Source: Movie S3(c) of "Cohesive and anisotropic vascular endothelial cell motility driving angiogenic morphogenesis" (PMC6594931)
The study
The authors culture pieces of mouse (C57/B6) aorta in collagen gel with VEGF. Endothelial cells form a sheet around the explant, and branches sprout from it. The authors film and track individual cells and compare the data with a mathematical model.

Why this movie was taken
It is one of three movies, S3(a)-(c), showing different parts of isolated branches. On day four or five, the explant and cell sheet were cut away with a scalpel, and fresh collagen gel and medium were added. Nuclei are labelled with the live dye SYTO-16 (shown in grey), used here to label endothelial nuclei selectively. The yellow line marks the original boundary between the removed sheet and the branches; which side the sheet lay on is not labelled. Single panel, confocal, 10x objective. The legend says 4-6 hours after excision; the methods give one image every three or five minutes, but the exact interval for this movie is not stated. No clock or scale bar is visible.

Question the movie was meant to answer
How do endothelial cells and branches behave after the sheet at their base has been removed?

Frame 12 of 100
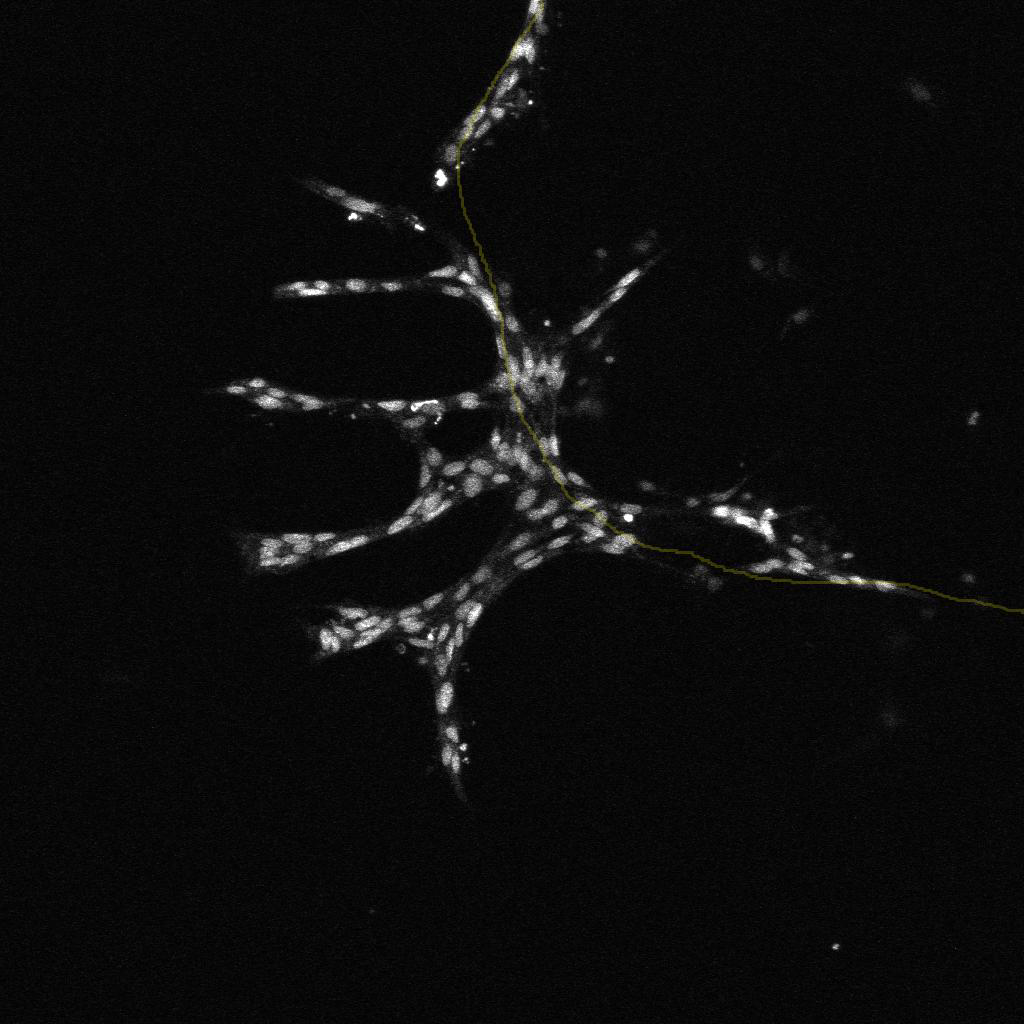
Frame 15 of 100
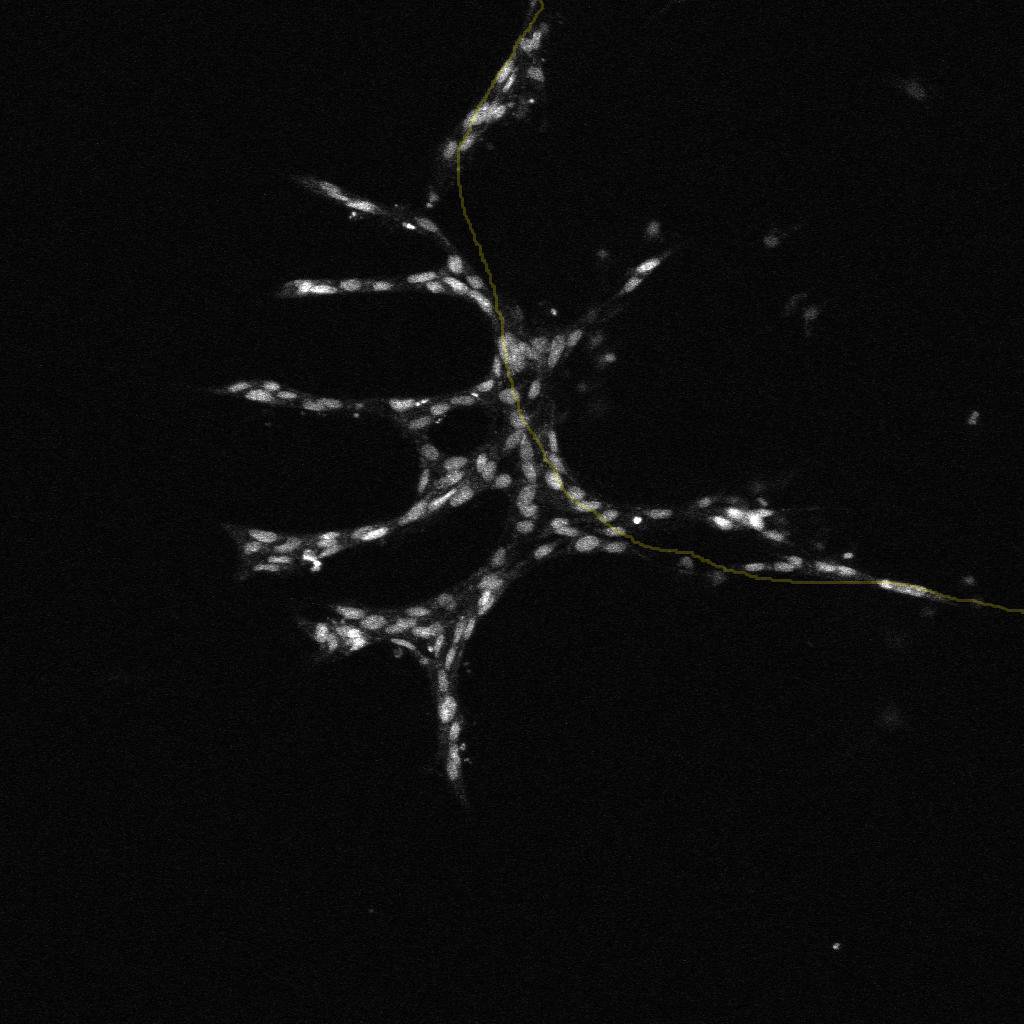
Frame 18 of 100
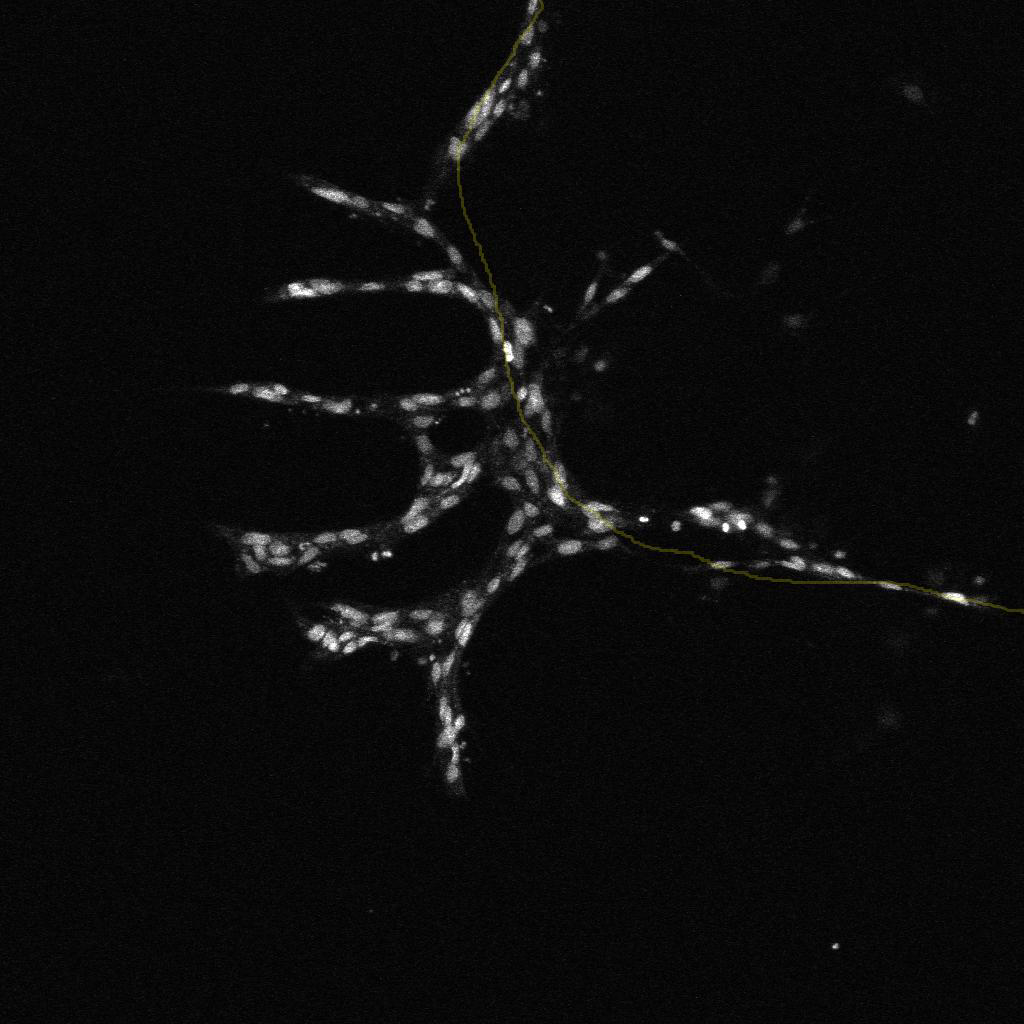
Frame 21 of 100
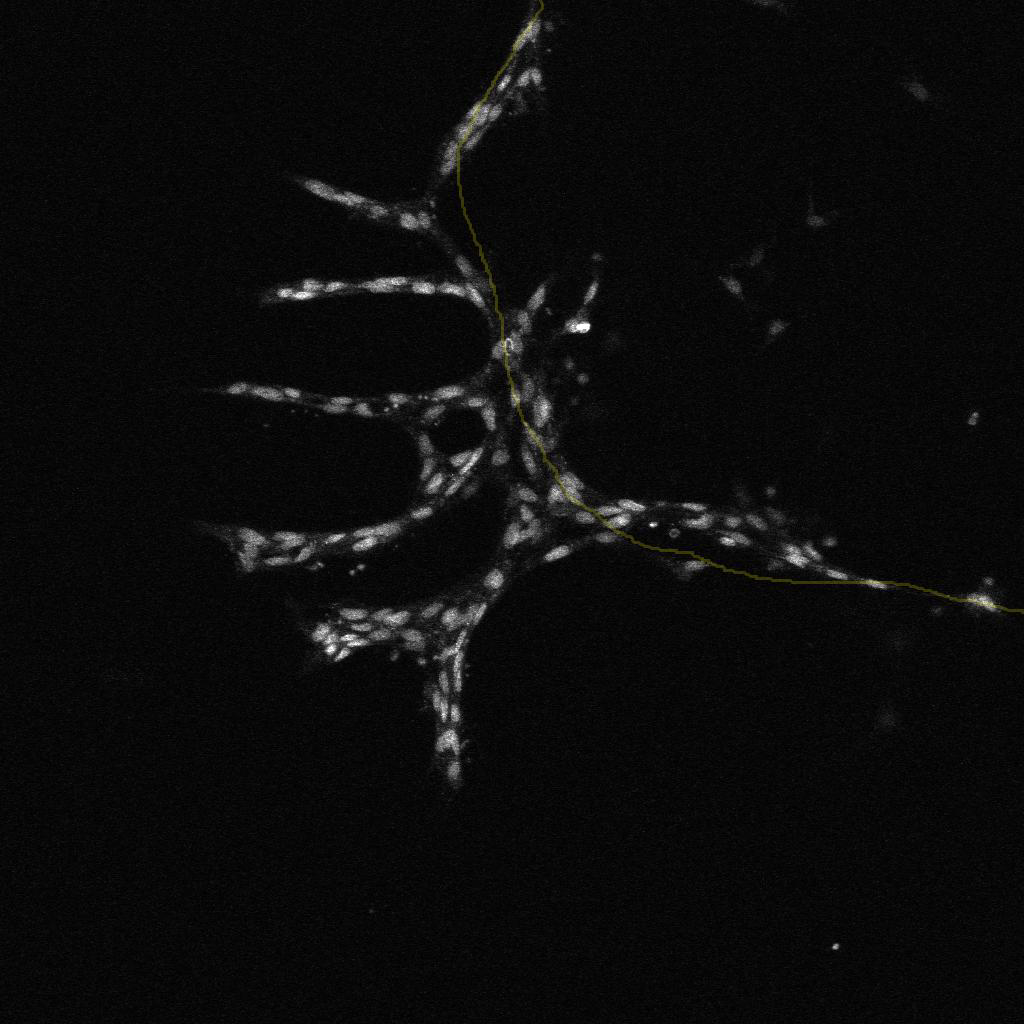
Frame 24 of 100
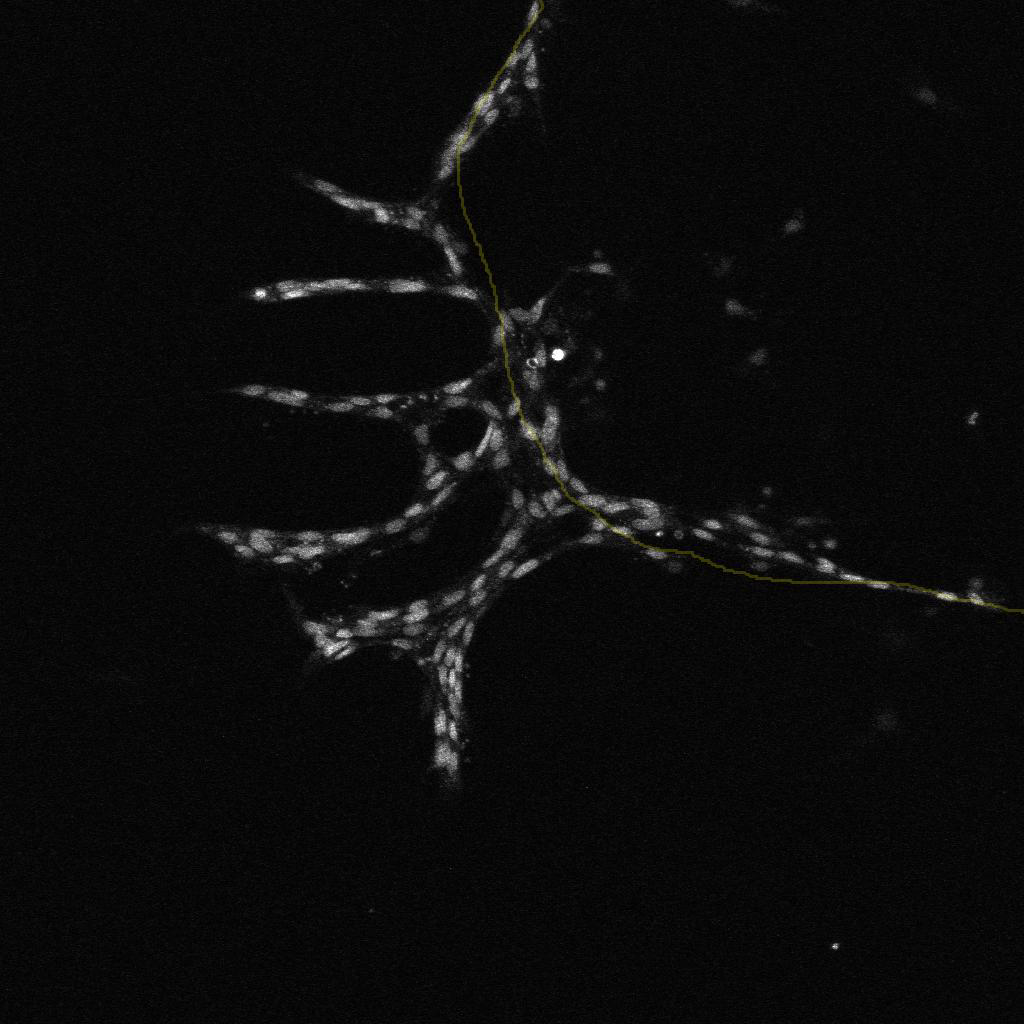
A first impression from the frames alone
Network geometry outlasts its cells: junctions and a small pillar-like gap stay in place while nuclei stream through. Seen: the small loop's gap stays in nearly the same place and at similar size from start to end, although the nuclei around it rearrange and its outer side empties and refills. The outer corner of the lower loop also stays almost fixed from about frame 45 to 94 while nuclei pass through it, outward and down the bridge. Inference: junction positions may be stored in something other than the cells present, such as a collagen pillar, deposited basement membrane or a proteolytic tunnel. Simple redistribution of cells does not explain a fixed junction. Persisting cytoplasm of cells whose nuclei lie elsewhere is the main alternative.

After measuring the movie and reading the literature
Vessel cords keep shape as cells exchange
In vessel branches grown in collagen, the shape of the network outlasts the arrangement of the cells inside it, and in one case two of the three arms of a fork came apart and were refilled within a few pixels of their old lines, although why is untested.

What holds the network's shape is untested: no matrix was imaged, and the decisive controls cannot be run on these films. What can be seen is narrower than the first reader's claim.

One small gap keeps its place (SD 3.9 x 1.5 px, enclosed in 29 of 34 sampled frames) while nuclei beside it change: 16% of occupants remain after thirty frames, by a simple tracker whose errors inflate turnover. It does not keep its size; it halves. The outer corner is only roughly fixed, and its bridge thins until some rows carry no signal.

This is not special to junctions. In 5 of 5 movies the outline stays recognisable after the nuclear arrangement inside has decayed to near chance, most weakly in S3a (the two measures are not strictly like for like). The source paper already shows cells overtaking, turning and shuttling within persisting cords, so exchange inside a cord embedded in collagen is expected.

One event adds something. At the upper fork, the lower arm around frames 8-12 and the upper around 9-13 drop to background level, then refill within a few pixels of their former midlines. The fork was not emptied: branch-side nuclei stayed within 25 px throughout. It is a single event, and fixed stumps rejoining by the shortest route would look much the same.

As a wider test, ground vacated for at least five frames was compared with never-occupied ground equally far from the network. Vacated ground was re-entered more often in 5 of 5 movies: 119 of 123 comparisons overall, and 86 of 92 for ground facing branch tips. These comparisons overlap in time, tips advance along their own axis, and brightness changes, marked in S4a, can imitate vacating. Six tip-facing comparisons went the other way, and most vacated ground was not re-entered.

Further evidence against a firm memory: three S4c branches shorten or vanish without rebuilding in the frames viewed; the one lost sheet-side spur regrows on another course; and tips enter fresh gel readily. One of two reference spots also moved about 10 px.

The nearest paper I opened finds that long-empty vessel sleeves are not re-used in the cornea and cites re-use in tumours. Against that, this is a small in vitro case of a known and contested kind. Supplementary Fig. S3 could not be displayed. Next step: reflection imaging of collagen with collagen IV and laminin staining at a fork after laser removal of all its cells, with one stump displaced.

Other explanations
1. Cells never fully left: cytoplasm below detection bridges the fork (about 30%). For: dim dye, 8-bit video, branch-side nuclei always within 25 px. Against: both arms fall from 18 or more to about 0-3 units for about 5 frames with neighbours in focus. For the bridge it is likely right: a faint strand is seen at most viewed frames, despite no-signal rows.
2. Geometry alone: fixed stumps rejoin by the shortest line (about 35%). For: gap only about 50 px, stumps stay put. Against: vacated ground elsewhere is also preferred, an imperfect control.
3. Tension sets junction position (about 15%). For: smooth concave outlines, gap shrinkage. Against: does not explain re-use of vacated tip paths.
4. The same few cells hold each junction (about 10%). For: the longest dwell is 51 frames at the gap and 36 at fork and corner. Against: only 8-16% of occupants remain at 30 frames, with link errors.
5. Imaging artefact (about 5%). No repeated frames; one spot steady, the second moves about 10 px; early bleaching is strong.
6. Intussusceptive pillar: not supported; the gap is a hole between cords with no visible cell signal, and no lumen or flow is shown.

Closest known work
Nearest opened outside the source: PMC6863948 (keyword passages). It reports that corneal basement-membrane sleeves emptied for 30 days are not re-used, and cites Mancuso et al. for re-use in tumours after 7 days. Same: whether vessels regrow in vacated paths. Different: in vivo, days, collagen IV imaged, opposite outcome in its own data.
PMC6594931 (source, opened): same cell exchange inside persisting branches; no junction or refill analysis.
Abstracts only: PMC8484481 (collagen fibres guide regrowth in fish fin), PMC7909651 (model of bifurcation persistence with flow), PMC3655287 (vascular islands), PMC4654812 (tip overtaking model).
PMC11219904 opened for 'tunnels', no match. From memory, unverified and not found by search: vascular guidance tunnels (Stratman/Davis) and Arima 2011.
Left as new: one fork with two arms breaking and refilling in this assay, and the re-entry rates in five movies.

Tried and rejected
'Fork fully lost its cells' (my first wording): withdrawn, nuclei remain within 25 px in every frame. 'Similar size' of gap: rejected. Spur as a further rebuild: different course, rejected. Persistent gap in other movies: none; only a drifting 300-430 px hole in S4a frames 73-100. Plain vacated-versus-never comparison is confounded by branch axis; tip-facing repeat kept the sign but does not remove the confound. High-threshold gap segmentation leaks. First corner coordinates were wrong and redone. No conversion to hours.

